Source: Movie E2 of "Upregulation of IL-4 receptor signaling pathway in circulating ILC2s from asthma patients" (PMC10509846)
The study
The authors sort ILC2s (CD45+ Lineage− CRTH2+ CD127+ CD161+) from the peripheral blood of patients with asthma and healthy subjects, and compare their cytokine secretion and gene expression.

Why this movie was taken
It is the low-magnification overview of live-cell imaging of secretion activity, with one asthma patient and one healthy subject. Sorted ILC2s sit in a nanoliter-well array chip (996 cubic wells, 80 µm per side) and are stimulated with IL-2 + IL-33 + TSLP. Capture antibody on each well floor binds secreted cytokine (IL-5 and IL-13 are assayed), which fluorescent detection antibody in the medium then labels; TIRF excitation lights only the well floor. Signal therefore reports secreted cytokine, not the cell itself. Two arrays are shown side by side; the panels are not labelled, so which donor is on which side is not stated, nor which cytokine is green. The printed clock runs from 00.0 to 48.7 hours. Scale bar 1000 µm.

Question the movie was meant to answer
Does cytokine signal appear in the wells during stimulation, when and in how many, and do the two donors differ?

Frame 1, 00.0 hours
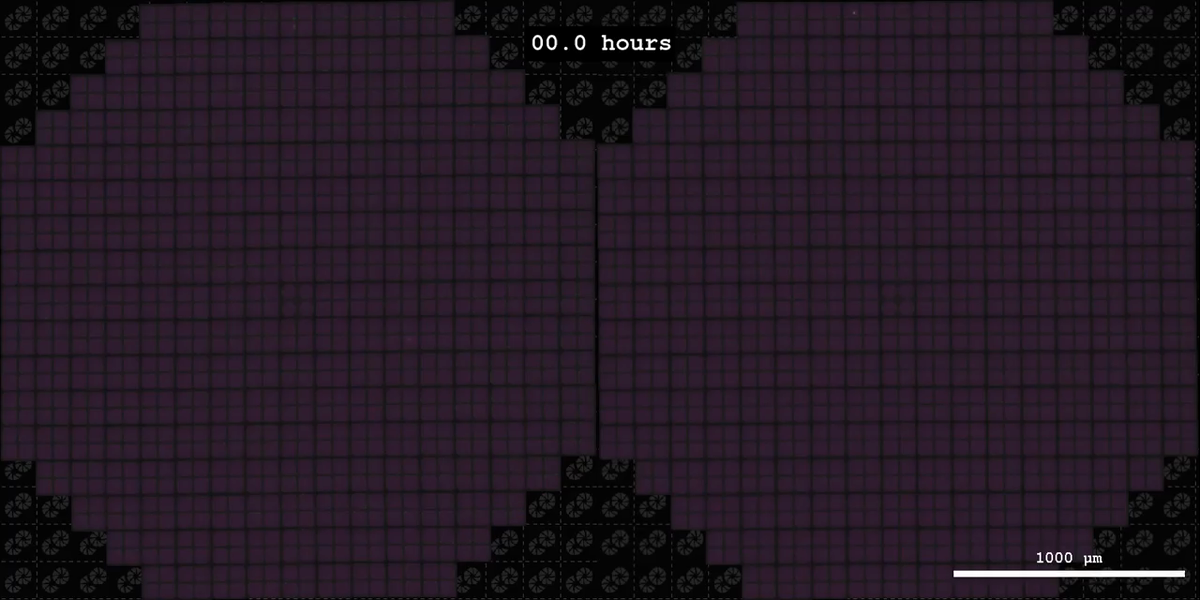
ILC2s are rare lymphocytes without antigen receptors that answer tissue alarm signals instead. IL-33 and TSLP, which are released by damaged or stressed epithelium, drive them through NF-κB and STAT5 respectively, while IL-2 adds STAT5 and survival input. In other work, these pathways act with GATA3 to switch on IL5 and IL13. IL-5 supports eosinophils, and IL-13 promotes mucus production and airway hyperreactivity, which is why these cells matter in asthma.

Here, sorted blood ILC2s from one patient and one healthy donor occupy separate arrays of tiny wells, so each well keeps the output of its own few cells, or none, apart from its neighbours. Cytokine caught on the floor and bound by detection antibody builds up a record of secretion, so the experiment can ask which wells respond, how soon, and whether the donors differ.

At 0 hours, the ILC2s have left no detectable secretion in either array: every floor shows the same dim, even signal, probably background from unbound detection antibody. The cells themselves are not visible, so a dark well could be empty or hold a silent cell. This baseline fits cells that probably store little ready-made cytokine and must first transcribe and translate it, but a single time point cannot show that.

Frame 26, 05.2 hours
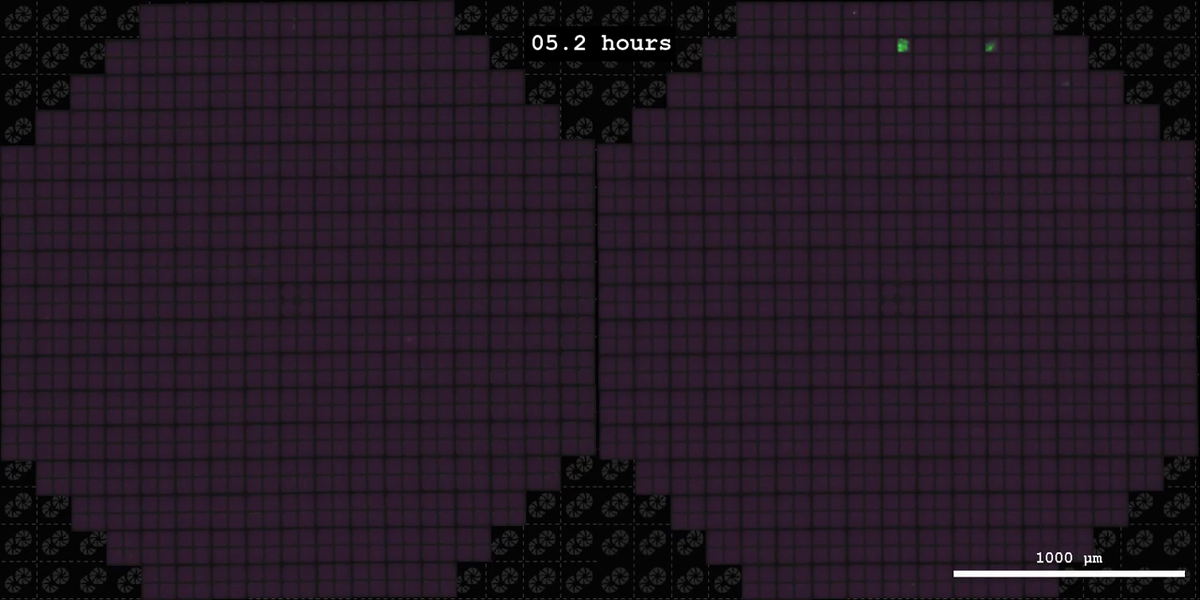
The first ILC2s have begun to secrete, clearly in only two wells of one donor's array, the one with the scale bar. Neither floor shows clear signal at 1.3 hours; both carry faint captured cytokine by 2.6 hours and brighten at 3.9 and 5.2 hours, one more strongly than the other. That short lag and continued rise fit cells making new cytokine after stimulation, although a delayed release of stored protein is not excluded. The deposits are patchy and do not fill the well, probably because antibody captures cytokine close to its source before it spreads. A third well, close to these two, carries a much fainter deposit from 3.9 hours.

Such early responders may have been primed in the donor's circulation, with open IL5 and IL13 loci; a dying cell leaking cytokine or binding detection antibody is less likely but possible. Only one cytokine is clearly detected, and its identity is not given. The other array shows no clear secretion. So few wells cannot establish a donor difference.

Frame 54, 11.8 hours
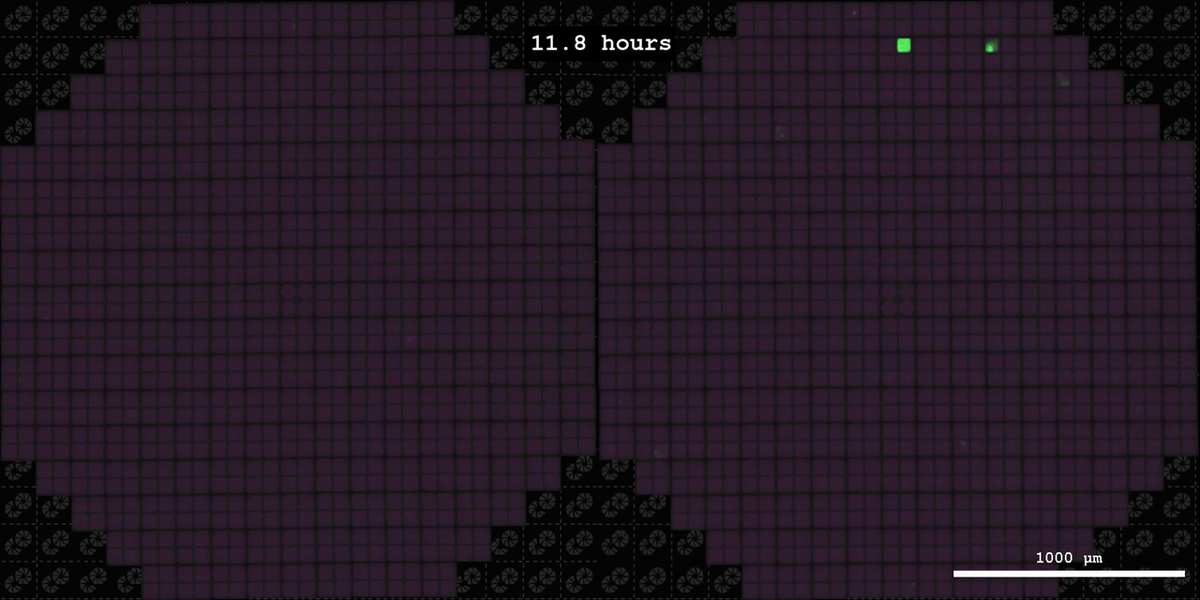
The early-responding ILC2s keep secreting rather than releasing a single burst. In the stronger well, captured cytokine spreads from patches to cover nearly the whole floor by about 9 hours, as expected if capture sites near the cell fill and further cytokine binds farther away. A moving cell could also spread the deposit. The dominant signal then nears the display's ceiling and stops reporting rate, but the second detection signal keeps climbing through 11.8 hours, so cytokine is still being captured; spectral overlap between the two labels could contribute to that second signal. The neighbouring early well accumulates more slowly and stays concentrated in one part of the floor, so output differs between wells, though cell number per well is unknown.

A few weaker wells now join in the same array: one gains a faint deposit from about 8 hours, another near the array's edge appears from about 7 to 9 hours, and the third well seen at 5.2 hours gains slowly. These could be ILC2s releasing little cytokine, but nonspecific antibody binding to cells or debris is possible. Such faint deposits look as if they mix both detection signals, but the compressed video does not keep their colour balance reliably, so this is weak evidence for joint IL-5 and IL-13 release. The other donor's array still shows no clear secretion.

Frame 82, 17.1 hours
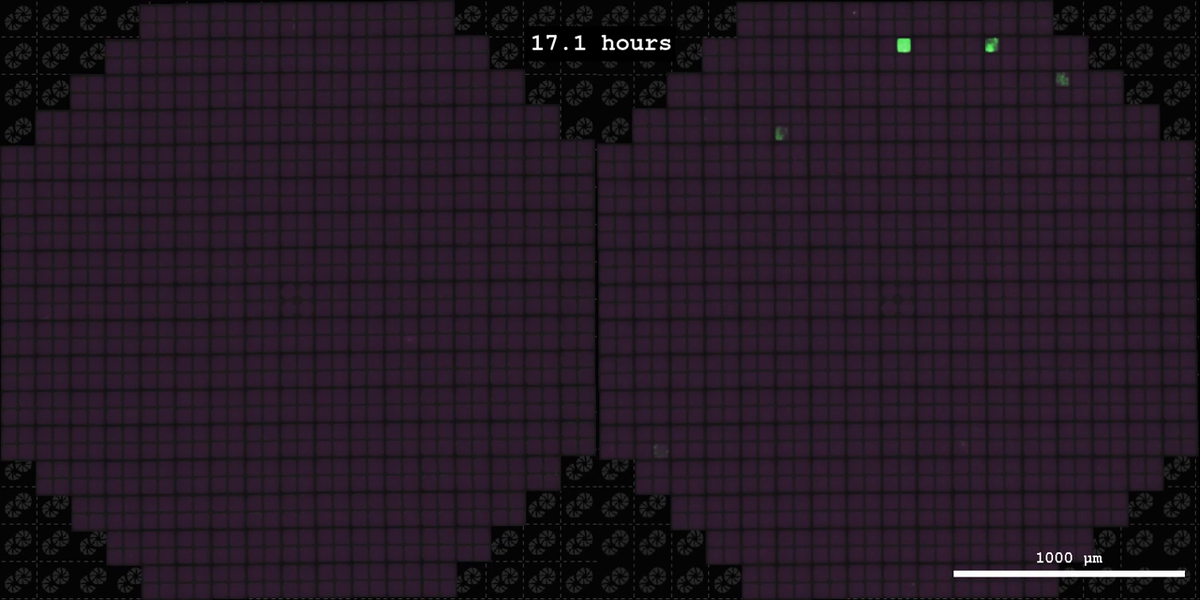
Two slow-responding ILC2 wells now commit to sustained secretion. Their deposits were barely above background at 11.8 hours, then climb steadily from about 13 to 14 hours and are unmistakable by 17.1 hours. This gradual rise makes debris or nonspecific binding less likely for these two. One detection signal dominates here as in the early responders, so one product is probably outpacing the other, although the channels' sensitivities may differ. The late well nearest the two early ones has the same deposit pattern, at the same clock times, as the patient well in the paper's high-magnification movie, so this array is very probably the asthma patient's. There a single cell crawls widely over the floor, which explains why its cytokine is laid down in scattered patches.

The weaker of the two early wells also keeps secreting: its deposit extends to a second part of the floor, as a moving cell or a second cell would produce. In the strongest well the dominant signal is at its ceiling, but the second signal still rises, so capture continues there too.

The fifth well stays faint but roughly doubles its deposit, so it is probably secreting slowly. No clearly new well appears, so this interval mainly reflects rising output from wells already detected. Such staggered timing could reflect differences in priming or in cell number. The other donor's array still shows no clear secretion.

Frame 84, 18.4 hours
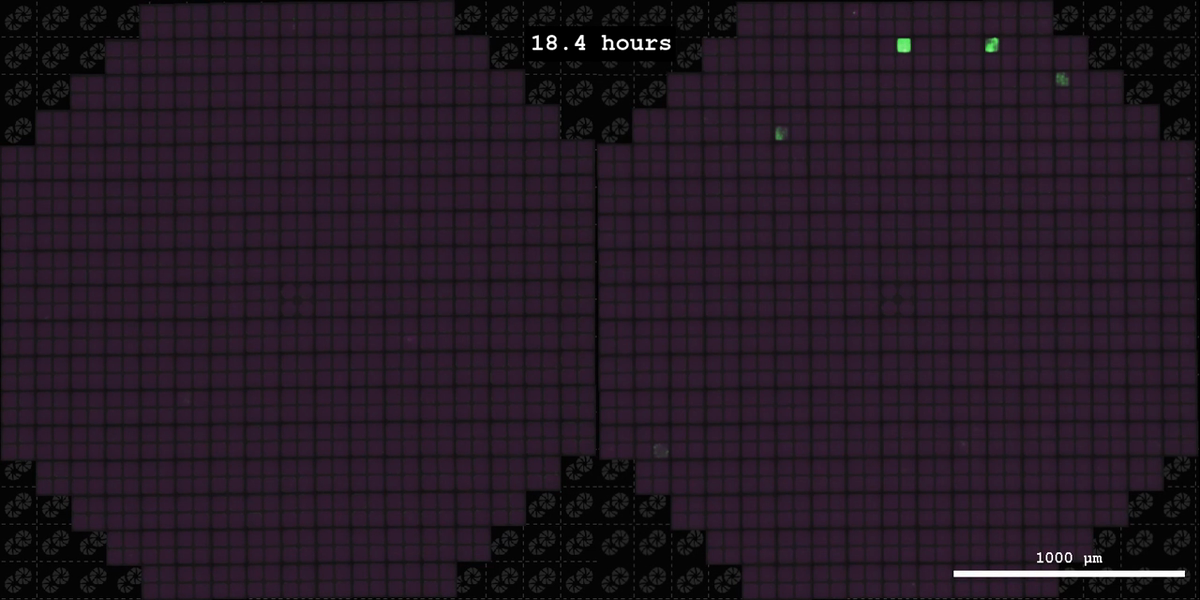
The responding ILC2s are still releasing cytokine, and the set of clear responders has not grown. The weaker early well makes the largest gain: its deposit rises by about a fifth in these 1.3 hours, its fastest step for many hours, and now covers most of the floor, so its cell has probably stepped up its output or moved on to fresh capture sites. In the slow-starting well nearest the array's centre, the deposit also brightens by about a fifth, mostly in the half of the floor that was already strongest, while the other half stays weak. That secreting cell has therefore probably stayed near one side, although uneven antibody coating could give the same pattern. The other late well gains more modestly.

Because captured cytokine accumulates, a continued rise points to ongoing secretion, probably sustained by persisting IL-33, TSLP and IL-2 signalling, though slow binding of detection antibody could add a little. The strongest well's dominant signal is at its ceiling and cannot show further output, and the fifth, faint well gains only slightly. The other donor's array still shows no clear secretion, although one well there is now very slightly above background. The contrast persists but rests on about five wells.

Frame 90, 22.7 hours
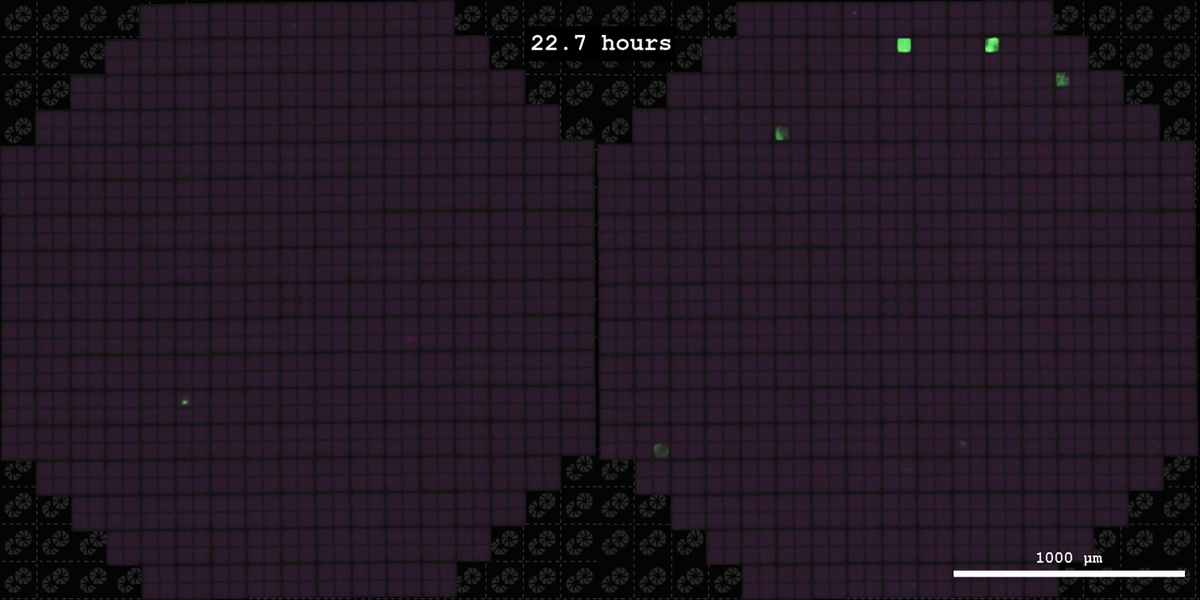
Secretion continues in the established wells, and the other donor's array now shows its first distinct signal. That signal is a single compact spot, much smaller than the well floor. It is at most a trace at 18.4 hours and bright at 22.7 hours, with no time point between. It could be an ILC2 just starting to release cytokine, caught right beneath it. A dying cell or particle that binds detection antibody would look similar, so it does not yet count as a responder; a deposit that keeps growing or spreads outward would support secretion.

In the first donor's array, the fifth well has brightened across its floor, gaining more than in any earlier interval, which makes nonspecific binding less likely: probably a slow or weak secretor. The weaker early well and the late wells also gain, so their cells are still releasing cytokine almost a day into stimulation. A tiny faint spot elsewhere in this array is too weak to interpret.

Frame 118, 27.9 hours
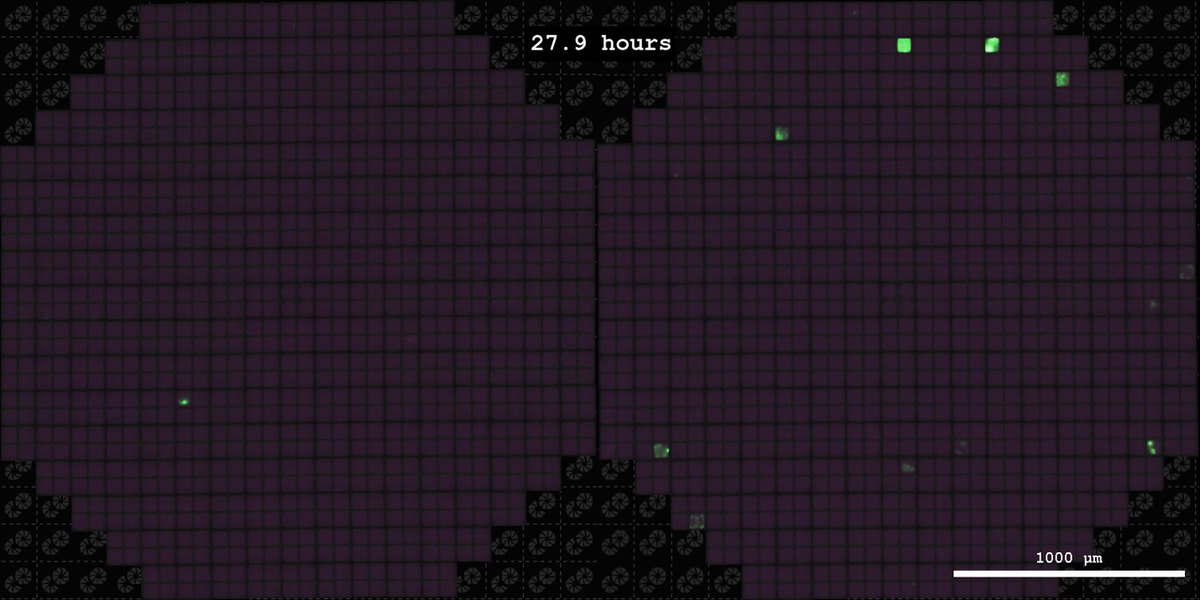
A second group of ILC2s begins secreting about a day into stimulation, roughly doubling the responding wells in the first donor's array to about ten. Three new deposits, in its lower half, are clearly detectable at 24.0 hours and then strengthen; two weaker ones near its side edge follow, one from about 25.3 hours and the other from 26.6 to 27.9 hours. The strongest newcomer starts as one compact spot and becomes two by 26.6 hours, as a moving cell, two cells or a division could produce. Most of the others are still faint, so they probably release little so far.

These cells may have begun less primed, needing prolonged IL-33, TSLP and IL-2 input to raise GATA3 and open their cytokine loci; cytokine building slowly to detection would also look late. The fifth well gains a bright focus, and the late wells keep filling.

The other donor's lone spot nearly doubles its captured signal between 22.7 and 27.9 hours while spreading little. That growth favours weak local secretion, but a particle or dying cell slowly binding antibody remains possible.

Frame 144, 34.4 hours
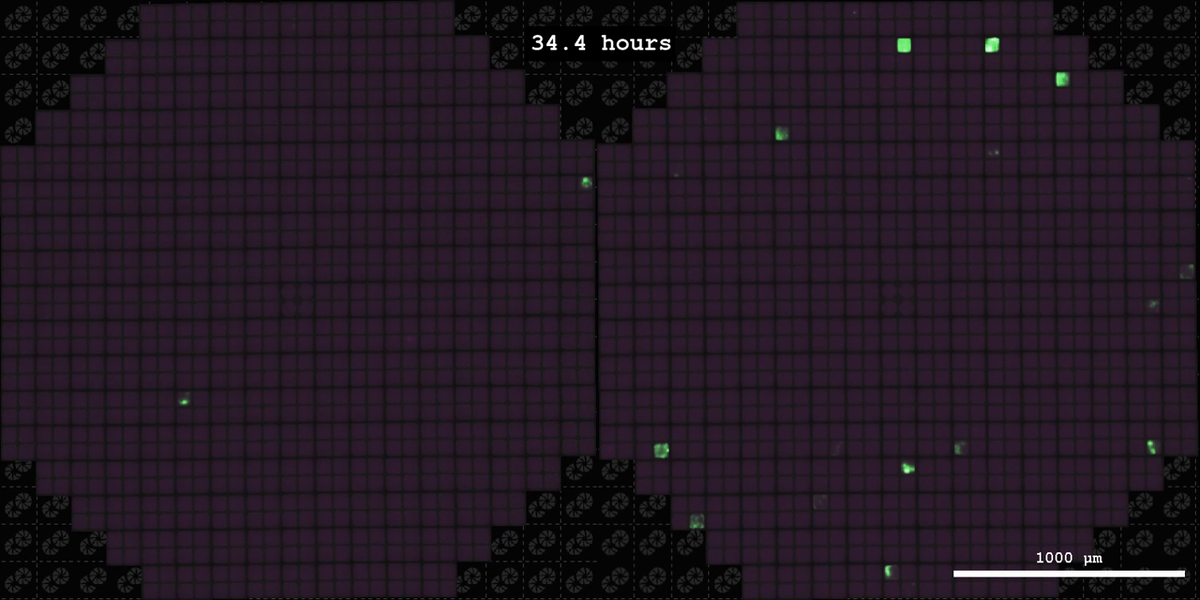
ILC2s keep switching on well into the second day, and the other donor's array now has its first convincing responder. Captured cytokine in a well at that array's side edge is faint at 30.5 hours, climbs at each later time point and appears at successive places on the floor, as a secreting, moving cell would leave it. The lone earlier spot behaves differently: after about 29 hours it almost stops gaining, apart from a faint second focus elsewhere in the same well. A cell that secreted for several hours, shifted slightly and then stopped or died would do this, and the second focus makes an inert particle less likely without excluding it.

In the first donor's array, a well at the lower margin goes from barely detectable at 31.8 hours to bright by 34.4 hours. That steep rise argues against slow accumulation, at least here: this cell probably stayed nearly silent, then released cytokine quickly, as if its cytokine loci opened late. One of the day-one newcomers also brightens steadily and forms intense foci, so its low output was only an early phase. About twelve wells are now clear, plus a few very faint ones. Older wells still gain, notably the late starter nearest the two brightest.

The donor difference persists, but response time now varies widely within each array, and cell loading remains unknown.

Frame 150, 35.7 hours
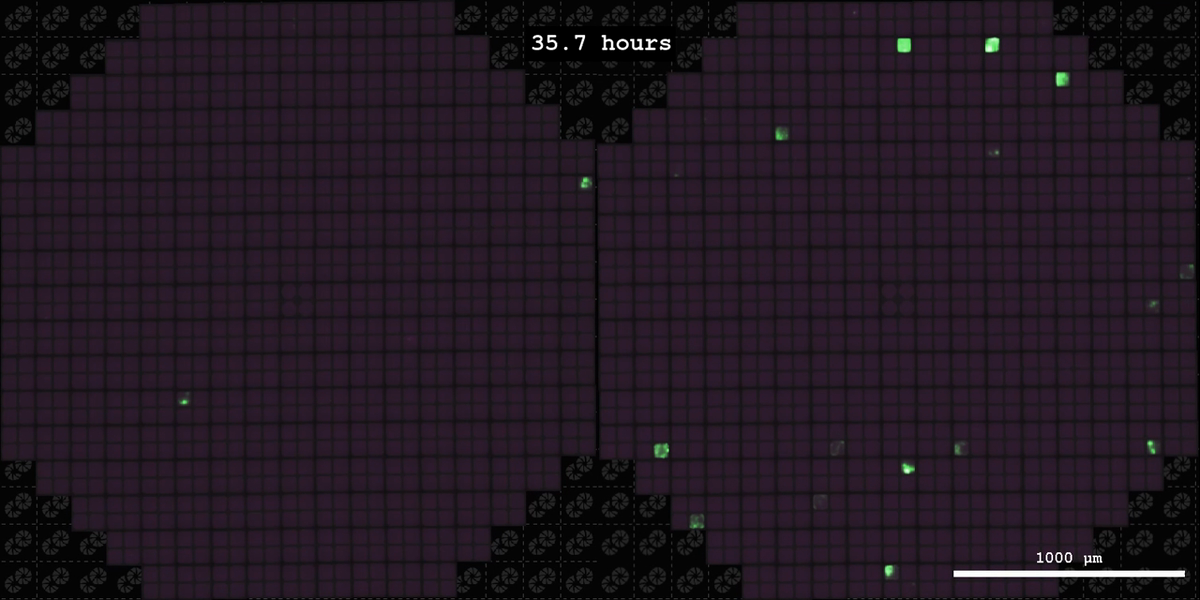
The recently activated ILC2s are still secreting, in both donors. In the other donor's edge well, captured cytokine builds up at a second site beside the original focus within 1.3 hours. This outward growth strengthens the case for true secretion, because fresh cytokine should bind free antibody nearby; a small shift of the cell, a second cell or a division could each add a focus. That array's older lone spot hardly changes, so it remains ambiguous.

In the first donor's array, the late, fast responder at the lower margin covers more of its floor, so its release has continued past the abrupt onset. One well in the lower half, barely visible at 34.4 hours, now carries a faint deposit across much of its floor. Such a diffuse pattern could come from a roaming cell or one resting off the floor, whose cytokine mixes before capture. Recruitment therefore continues, slowly, and the donor difference persists.

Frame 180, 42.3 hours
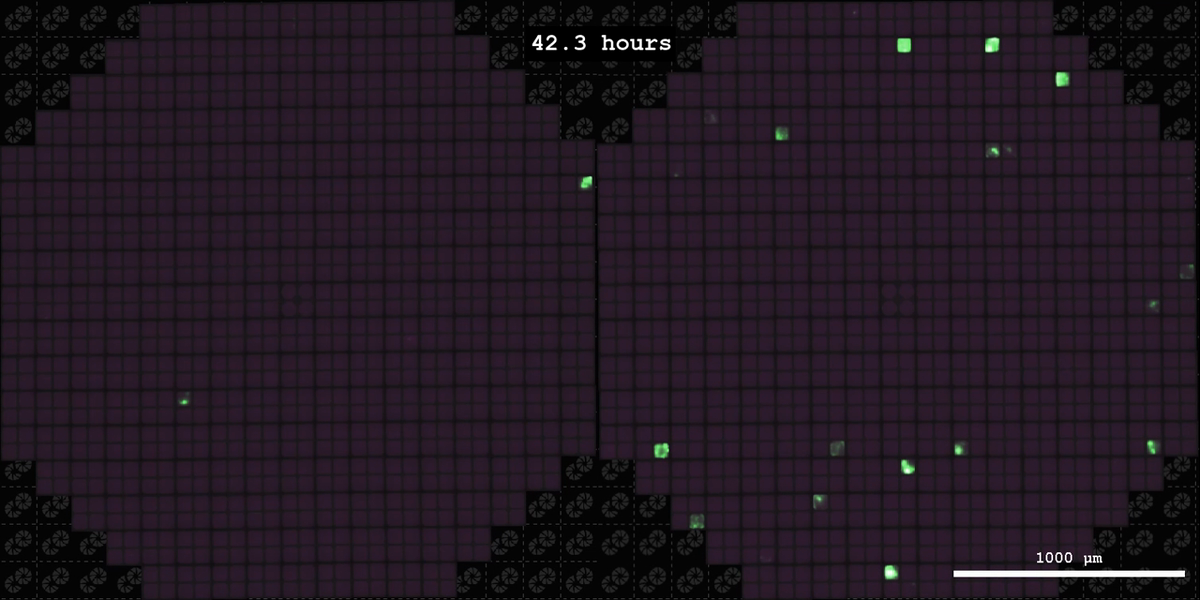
Weakly secreting ILC2s step up to strong output between about 36 and 42 hours, while few new cells join. In the first donor's array, a well below the brightest group brightens as two small spots up to 37.0 hours, then doubles its deposit and spreads by 38.4 hours, after which it gains only slowly. This looks like a surge of release lasting a few hours, or a cell moving on to unused capture sites. Another in the lower half climbs steadily and forms an intense focus by 38 to 40 hours. Of two wells there with diffuse, faint deposits traced along their walls, one gains a bright focus between 41.0 and 42.3 hours, as if its cell raised its output or settled on the floor; the other stays diffuse. Low release can therefore precede a sharp rise, perhaps as cytokine transcription strengthens.

The fast responder at the lower margin now covers most of its floor. Two faint deposits are new, one of them beside the surging well; leakage is unlikely, because neighbours of far stronger wells stay dark.

In the other donor's edge well, the foci merge, indicating continued secretion, whereas the lone spot no longer changes, so if a cell made it, that cell has stopped releasing detectable cytokine. The contrast, about fifteen clear wells against one plus that ambiguous spot, persists, but cell loading is still unknown.

